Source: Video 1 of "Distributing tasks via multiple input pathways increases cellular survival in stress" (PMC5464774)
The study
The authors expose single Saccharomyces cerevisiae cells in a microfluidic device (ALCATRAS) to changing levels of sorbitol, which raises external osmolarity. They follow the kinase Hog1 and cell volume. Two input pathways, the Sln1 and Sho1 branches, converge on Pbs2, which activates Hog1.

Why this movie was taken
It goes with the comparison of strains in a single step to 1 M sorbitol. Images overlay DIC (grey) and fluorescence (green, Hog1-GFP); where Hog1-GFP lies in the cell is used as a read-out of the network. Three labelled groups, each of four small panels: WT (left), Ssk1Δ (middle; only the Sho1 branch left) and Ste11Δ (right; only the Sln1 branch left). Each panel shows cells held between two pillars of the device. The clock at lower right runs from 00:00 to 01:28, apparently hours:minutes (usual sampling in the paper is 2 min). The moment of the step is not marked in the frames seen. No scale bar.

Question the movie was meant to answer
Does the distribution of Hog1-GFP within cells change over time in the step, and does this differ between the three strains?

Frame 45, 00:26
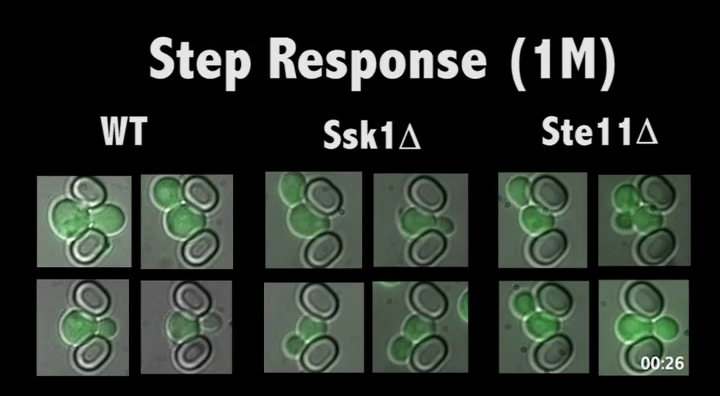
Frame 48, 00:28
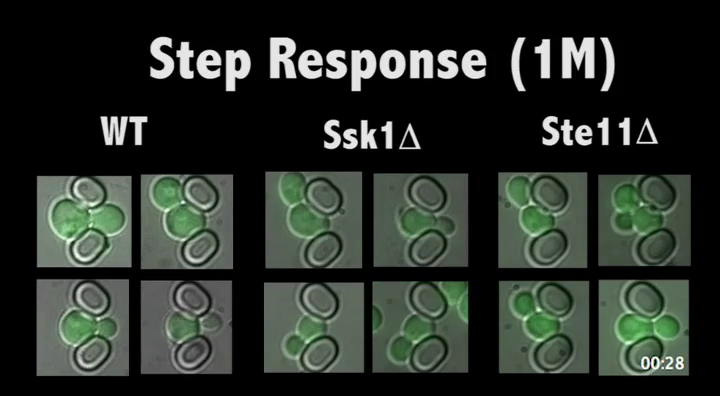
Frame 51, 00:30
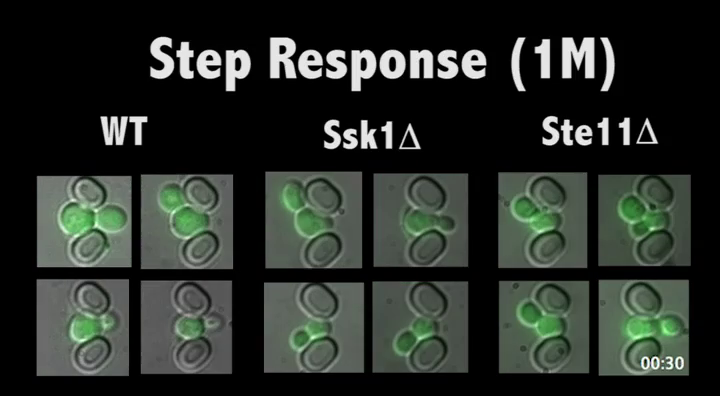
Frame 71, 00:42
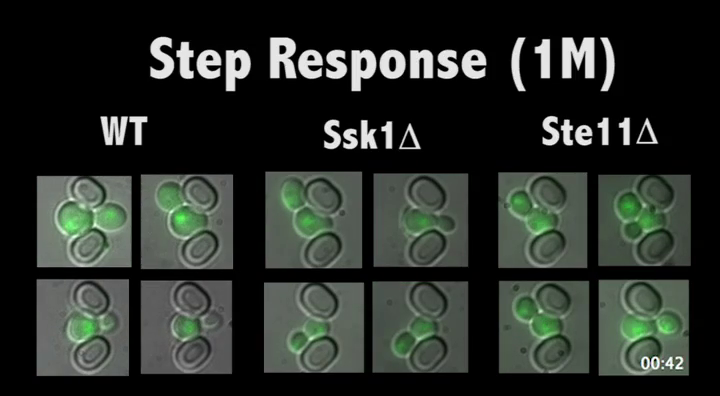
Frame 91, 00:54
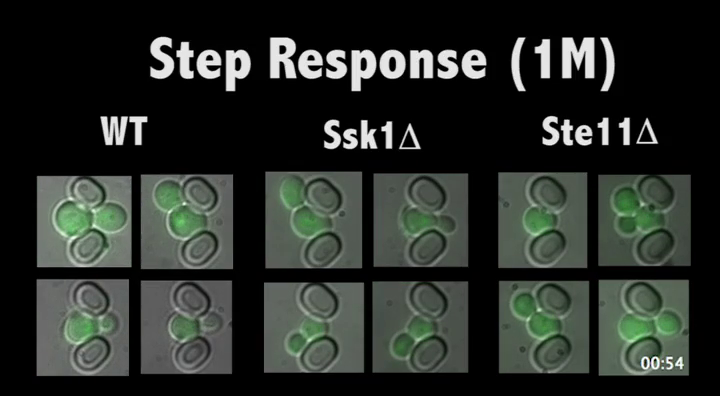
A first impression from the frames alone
Cells with only the Sln1 branch refill, and as a group clear nuclear Hog1, earlier than WT. Seen: after the shared shrinkage at 00:30, Ste11Δ outlines come back towards pre-stress size sooner than WT and Ssk1Δ. Their probable nuclear spots mostly fade by about 00:50 to 00:54, while two WT mothers and one Ssk1Δ mother still hold spots. Established: Hog1 promotes glycerol accumulation, and volume recovery removes the input. Inference: losing an input branch might be expected to slow adaptation, so faster recovery is notable. The Sho1 branch may normally prolong signalling or restrain refilling, the Ste11Δ cells may have shrunk less, or their chamber may have received a weaker or earlier step.

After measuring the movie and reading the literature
Sln1-only yeast recover about as fast as wild-type
In this movie three of four mother cells with only the Sln1 branch clear Hog1 from the nucleus before any of the four normal mothers, but a faster refilling is not established, and the paper's averages over more than a hundred cells per strain show no earlier recovery in the same 1 M step.

Tests that could not be run come first: no nuclear marker, flow trace, sho1Δ strain or STE11 rescue is in the movie, so cause is untested.

When yeast meet high sorbitol they lose water, Hog1 enters the nucleus, glycerol builds up, the cell refills and Hog1 leaves. The first reader thought that cells with only the Sln1 branch (Ste11Δ) finished this cycle sooner than wild-type.

Half of that is seen. All panels step between 00:28 and 00:30. With a measuring disc that follows each cell, nuclear Hog1 fell to half in 11, 21, 11 and 14 min in the four Ste11Δ mothers, against 19 to 22 min in the four wild-type mothers. Three of four Ste11Δ mothers cleared before every wild-type mother; the fourth did not. Permutation gives p = 0.09-0.11 for half-clearing and 0.06-0.11 for 85% clearing. My first, fixed-disc measurement showed less (p about 0.6), because of poor placement in one panel, so I now credit this part more.

The other half is not established. Rim-to-rim width fell equally in both strains (p = 0.46), so the Ste11Δ cells did not visibly shrink less. Half-recovery times overlap: 11 to 28 min in four wild-type mothers and 3.5 to 16 min in three measurable Ste11Δ mothers, with p = 0.26 and values that change with the line chosen. Only one Ste11Δ mother is clearly ahead.

The source paper answers the general question. Figure 2A plots this comparison and cites this movie. Over 192 wild-type and 148 ste11Δ cells, the volume curves coincide and nuclear Hog1 leaves slightly later, not earlier, in ste11Δ. The text calls the averages equivalent or almost identical and single Sln1-only cells noisier. I infer that the four panels are an unrepresentative sample.

Some plotted results lean the reader's way. At 1.2 M ste11Δ volume recovers well ahead of wild-type, and with PBS2 under a controllable promoter, ste11Δ Hog1 adapts before volume. Others lean against: at 0.4 M ste11Δ volume lags, and in most ramps its Hog1 stays high as long as wild-type's or longer.

Videos 2 and 3 have no Hog1 signal and cells too small to measure. The nearest opened paper is the source itself; a heat-shock study of the same branches (PMC6181916) does not address recovery from a sorbitol step in the passages read.

Verdict: a real but small-sample tendency in nuclear clearing, unproven refilling, and nothing new beyond the paper's own plots.

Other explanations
1. Sho1 branch normally prolongs signalling or restrains refilling at 1 M (about 5%). For: 3 of 4 mothers; at 1.2 M the paper plots ste11Δ volume ahead of WT; its model has cross-inhibition and predicts more glycerol in the fast mutant. Against: 1 M averages; 0.4 M ste11Δ volume lags WT; at 1.2 M the Hog1 adaptation-time mode is not earlier in ste11Δ; in ramps ste11Δ Hog1 mostly overshoots and stays high as long as or longer than WT, with 0.055 M/min the exception. The paper's 'quicker' in ramps is response time, not recovery. Untested: cause.
2. Ste11Δ cells shrank less (about 3%). The average trough is slightly shallower (about 0.63 vs 0.60 by eye); widths in the movie do not differ (p 0.46, 3 vs 4 cells).
3. Weaker or earlier sorbitol in their chamber, or panels from different runs (about 3%). All panels step in the same interval; chambers share medium, monitored by Cy5. Video 1 has no flow trace, so dose cannot be tested.
4. Measurement or display artefact (about 4%). The size of the effect depends on disc placement (p 0.60 fixed vs 0.06-0.11 tracked); green gain and compression differ between panels; strains differ in cell size and overlap with neighbours.

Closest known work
Nearest, opened: PMC5464774 (the source): same strains, step and read-outs in large n; the difference is that it finds no earlier recovery at 1 M, and says earlier work found the Sln1-only mutant almost identical to WT in steps. Nothing is left as new. Also opened: PMC6181916: compares branch mutants (sho1Δ, ssk1Δ) after heat shock and finds the Sln1 branch responsible; the passages read have no ste11Δ volume or nuclear-exit timing in a sorbitol step. Not opened, title/opening only: PMC13233613, PMC7049814, PMC6347418, PMC4411306. PMC3531907 and PMC2495015 were not available.

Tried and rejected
Thresholded green area: rejected, masks leaked into neighbours. Fixed-disc nuclear index: Ste11Δ panel 2 and SK1 neighbour unreliable; it understated the strain difference, so it is reported but superseded. First rim tracking failed for ST2 and was unstable for SK2; sub-pixel version failed for WT3; back-tracked version is used, though ST2 width remains unmeasurable, some rows are unstable and SK2 was left out. Buds and neighbours were not counted as independent cells. Video 2 intensity scan gave only clock-step changes. Searches gave no closer single-cell test.

